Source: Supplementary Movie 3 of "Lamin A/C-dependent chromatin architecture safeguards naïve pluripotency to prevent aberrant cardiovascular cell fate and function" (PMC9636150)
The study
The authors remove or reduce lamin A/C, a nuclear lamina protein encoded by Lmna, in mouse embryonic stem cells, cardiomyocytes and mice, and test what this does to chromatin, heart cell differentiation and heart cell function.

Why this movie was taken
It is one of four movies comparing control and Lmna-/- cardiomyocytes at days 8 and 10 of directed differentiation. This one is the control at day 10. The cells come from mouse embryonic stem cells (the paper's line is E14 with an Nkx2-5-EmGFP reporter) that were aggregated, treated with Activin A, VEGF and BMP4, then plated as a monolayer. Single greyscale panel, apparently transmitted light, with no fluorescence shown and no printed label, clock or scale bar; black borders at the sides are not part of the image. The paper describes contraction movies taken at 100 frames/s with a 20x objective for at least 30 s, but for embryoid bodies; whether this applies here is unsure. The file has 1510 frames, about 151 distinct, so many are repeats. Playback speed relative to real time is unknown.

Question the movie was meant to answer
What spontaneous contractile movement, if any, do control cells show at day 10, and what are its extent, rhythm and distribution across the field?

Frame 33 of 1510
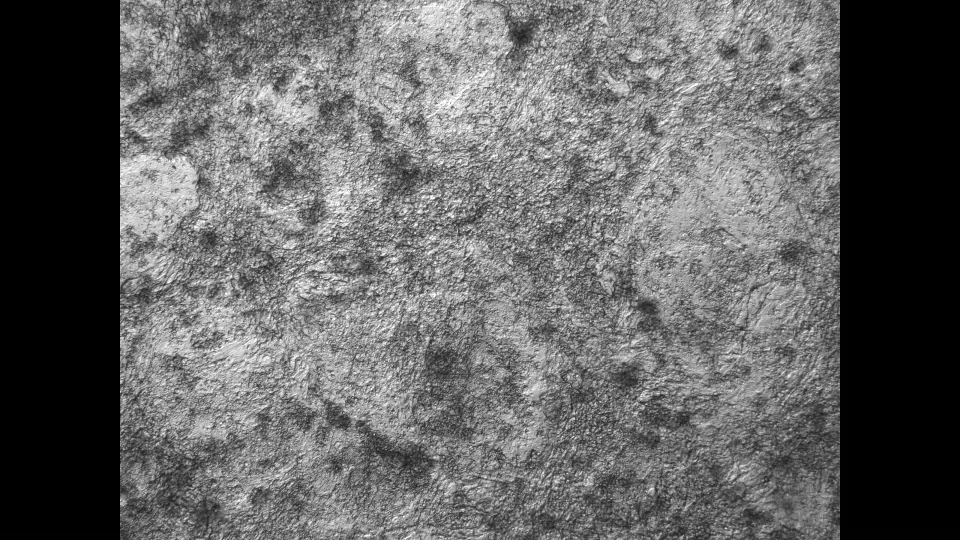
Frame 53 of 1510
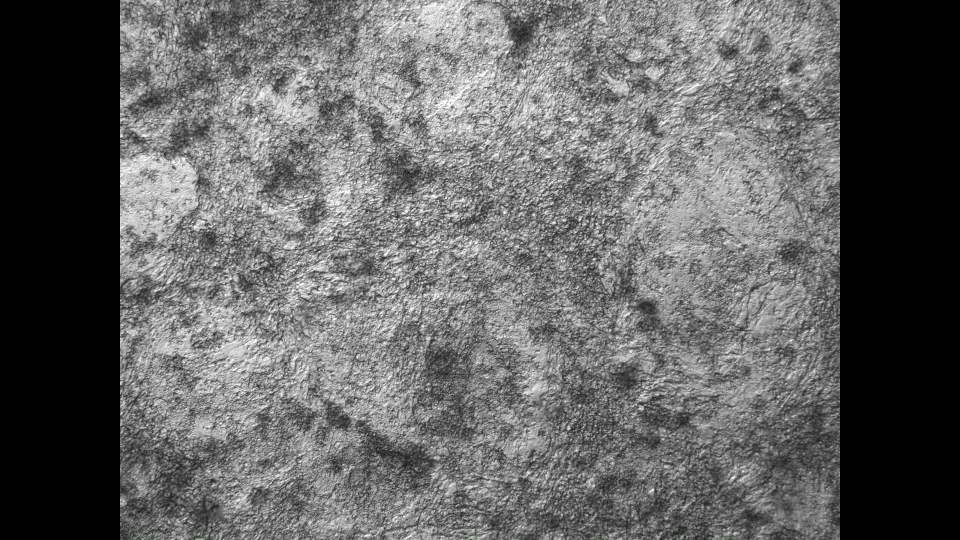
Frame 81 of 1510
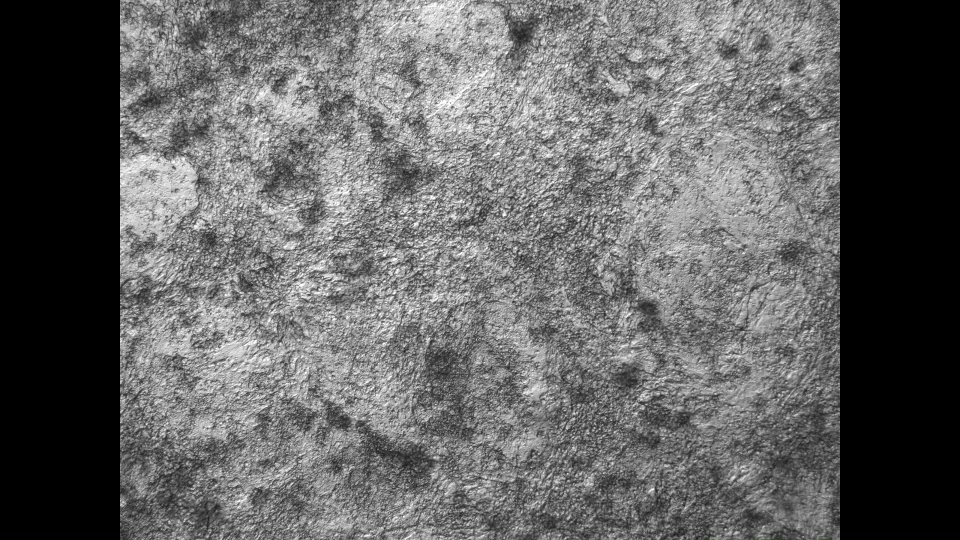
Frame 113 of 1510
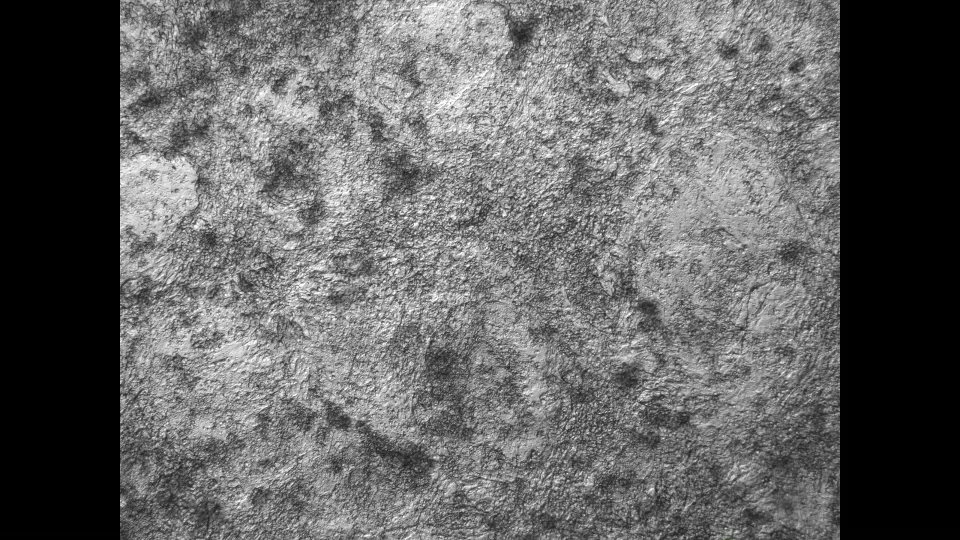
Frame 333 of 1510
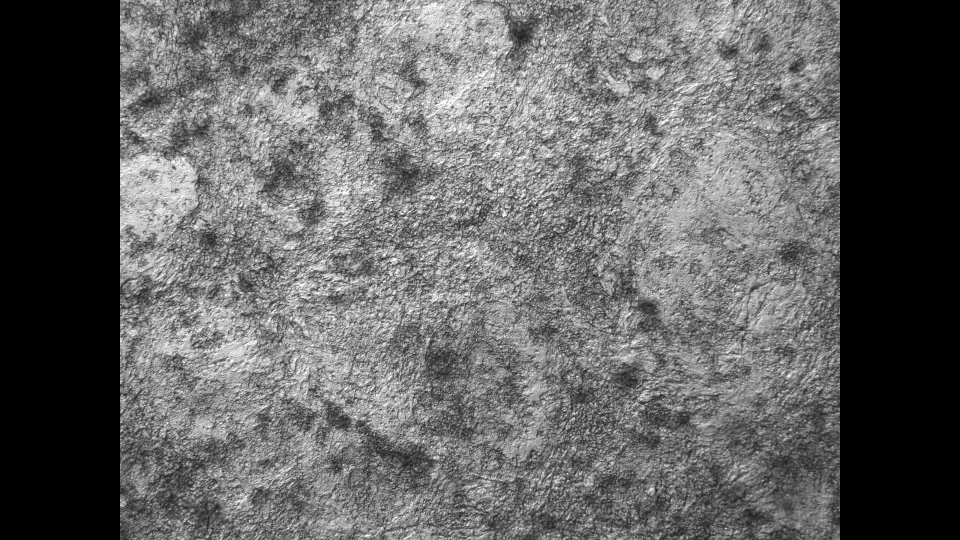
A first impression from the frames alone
One travelling contraction, in the same order each beat, takes about a quarter of a cycle to cross roughly a hundred cell widths. The movie shows thirteen complete beats that enter from the same side and keep the same regional delays. The last view catches a fourteenth starting there. From texture grain, the field is very roughly a hundred cells wide (my estimate, no scale bar). A well-coupled cardiac sheet would normally be expected to activate that distance in a small part of the cycle, so conduction may be slow, or the path may wind around quiet tissue. Part of the delay may be mechanical, because early tissue tugs late tissue. The background asks about rhythm and distribution, but a stable, slow conduction path is a further property that could be compared between control and Lmna-/- cells.

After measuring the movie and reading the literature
Each heartbeat sweeps the sheet in fixed order
In one field of normal mouse heart cells, all thirteen complete beats begin in the upper-left tissue and reach the lower-right tissue about a quarter of a beat cycle later, a kind of travelling beat already known in young heart-cell cultures.

What cannot be settled comes first. No dye, clock or scale bar exists here, so electrical conduction and its true speed are untested, and no second control movie is sampled finely enough to replicate the result.

What is seen is firm. With repeats removed, 151 distinct images remain. Optical flow, checked on a synthetic shift, shows 13 full beats every 11.39 +/- 0.32 frames and the start of another. On 13 of 13 beats movement begins in upper-left tissue and ends at lower right. Each beat's arrival map matches the others at 0.96-0.99; seven regions keep strict order in 11 beats, the first two tying in the other 2. The earliest and latest tenths of tissue are 2.94 +/- 0.20 frames apart, 26% of a cycle. The reader's order and quarter-cycle delay are right, but the start lies above the flat left island, which is nearly still.

Early tissue might merely pull late tissue. If so, local shortening should not travel. It does in 6 of 8 regions, from upper left to lower right, and 3 of them are stretched just before shortening. The other 2, along the top, move late without clear shortening, so some late motion may be passive. Displacement and shortening onsets agree only moderately (r = 0.60), and late tissue also stays contracted longer, which a pure travelling delay would not give. I therefore give a travelling activation 0.7, and regional differences between excitation and contraction 0.15, as contraction order can differ from electrical order in human sheets (PMC7511828).

Slowness is about even odds. Movie 2 alternates every frame, which at 100 frames/s would mean 50 beats per second; a longer interval is likely if the movies share one. About 0.1 s would give a few mm/s, under the 35 mm/s reported for day-18 human ES-derived sheets (PMC5339708). Quiet patches add little as detours, and the hundred-cell width has no support in the texture.

Movie 4, lacking lamin A/C, shows a smaller delay, 0.11 cycle against 0.22, but in differently shaped tissue and one field; no genotype claim follows.

Fig. 8 and Supplementary Fig. 8 plot whole-field traces only, and keyword reading found no propagation. The behaviour is known: brightfield convergence analysis has resolved contractile waves in young iPSC cultures (PMC5583397), and calcium waves cross day 7-8 mouse ES-derived cultures (PMC5059139). Only this instance is new.

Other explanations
1. Passive tugging is the main cause: 0.1. For: G and H, and the 0.60 correlation. Against: shortening itself is sequential in 6 of 8 regions.
2. Near-simultaneous excitation with regional differences in excitation-contraction delay or contraction time: 0.15, not excluded. For: contraction order departs from electrical order in spontaneous human sheets (PMC7511828), and late regions relax disproportionately late. Against: smooth gradient in one direction.
3. Several pacing areas locked in a fixed order: 0.1; same map expected, not tested.
4. Winding path round quiet tissue explains the delay (a sub-claim of the reader's, not exclusive): came out weak; a path penalised for crossing quiet tissue correlates 0.839 with arrival, an unpenalised one 0.828.
5. Artefact of repeats, drift or camera readout: below 0.02. Repeats were removed, still islands lie within the field, and a readout scan cannot give left-right delays of nearly three frames.

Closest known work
Nearest: PMC5583397 (opened in passages). Brightfield optical flow with convergence in iPSC cardiomyocyte cultures shows DIV 7 centres at one frequency with progressively delayed phases and a contractile wave at 10 frames/s at DIV 10, synchronous a day later even across non-beating barriers. Same phenomenon and same kind of measurement. What is left as new is only this instance: a mouse ES monolayer at day 10, with the order counted over 13 beats.
PMC5059139 (passages): large propagating calcium waves in mouse ESC-derived day 7-8 EBs and in early crescents; EBs and calcium rather than monolayer strain.
PMC5339708 (passages): hESC-CM conduction about 35 mm/s at day 18, up to 120 mm/s at day 28; slower when immature.
PMC7511828 (passages): paced human sheets 0.19-0.23 m/s; contraction order can differ from electrical order.
PMC6531493 (passages): LMNA K219T slows conduction in human iPSC-CMs, so conduction as a lamin readout is already studied.

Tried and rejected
Two flow runs failed, one with no output and one with NaN from an over-strict quiet-frame threshold; fixed in a check. Detour model: almost no gain. Movie 2 phase map: two phases only, at the sampling limit. Movie 1: 239 of 3,888 blocks usable. Movie 4 first gave a 5-95% span of 0.215 cycle, reduced to 0.11 (10-90%) when motion was referred to a rest phase; the two are not the same measure, and shortening was not mapped there. Absolute speed from 100 frames/s: rejected, since Movie 2 would beat at 50 Hz. Cell count from texture: no peak. A search for early heart-tube speeds found nothing usable.

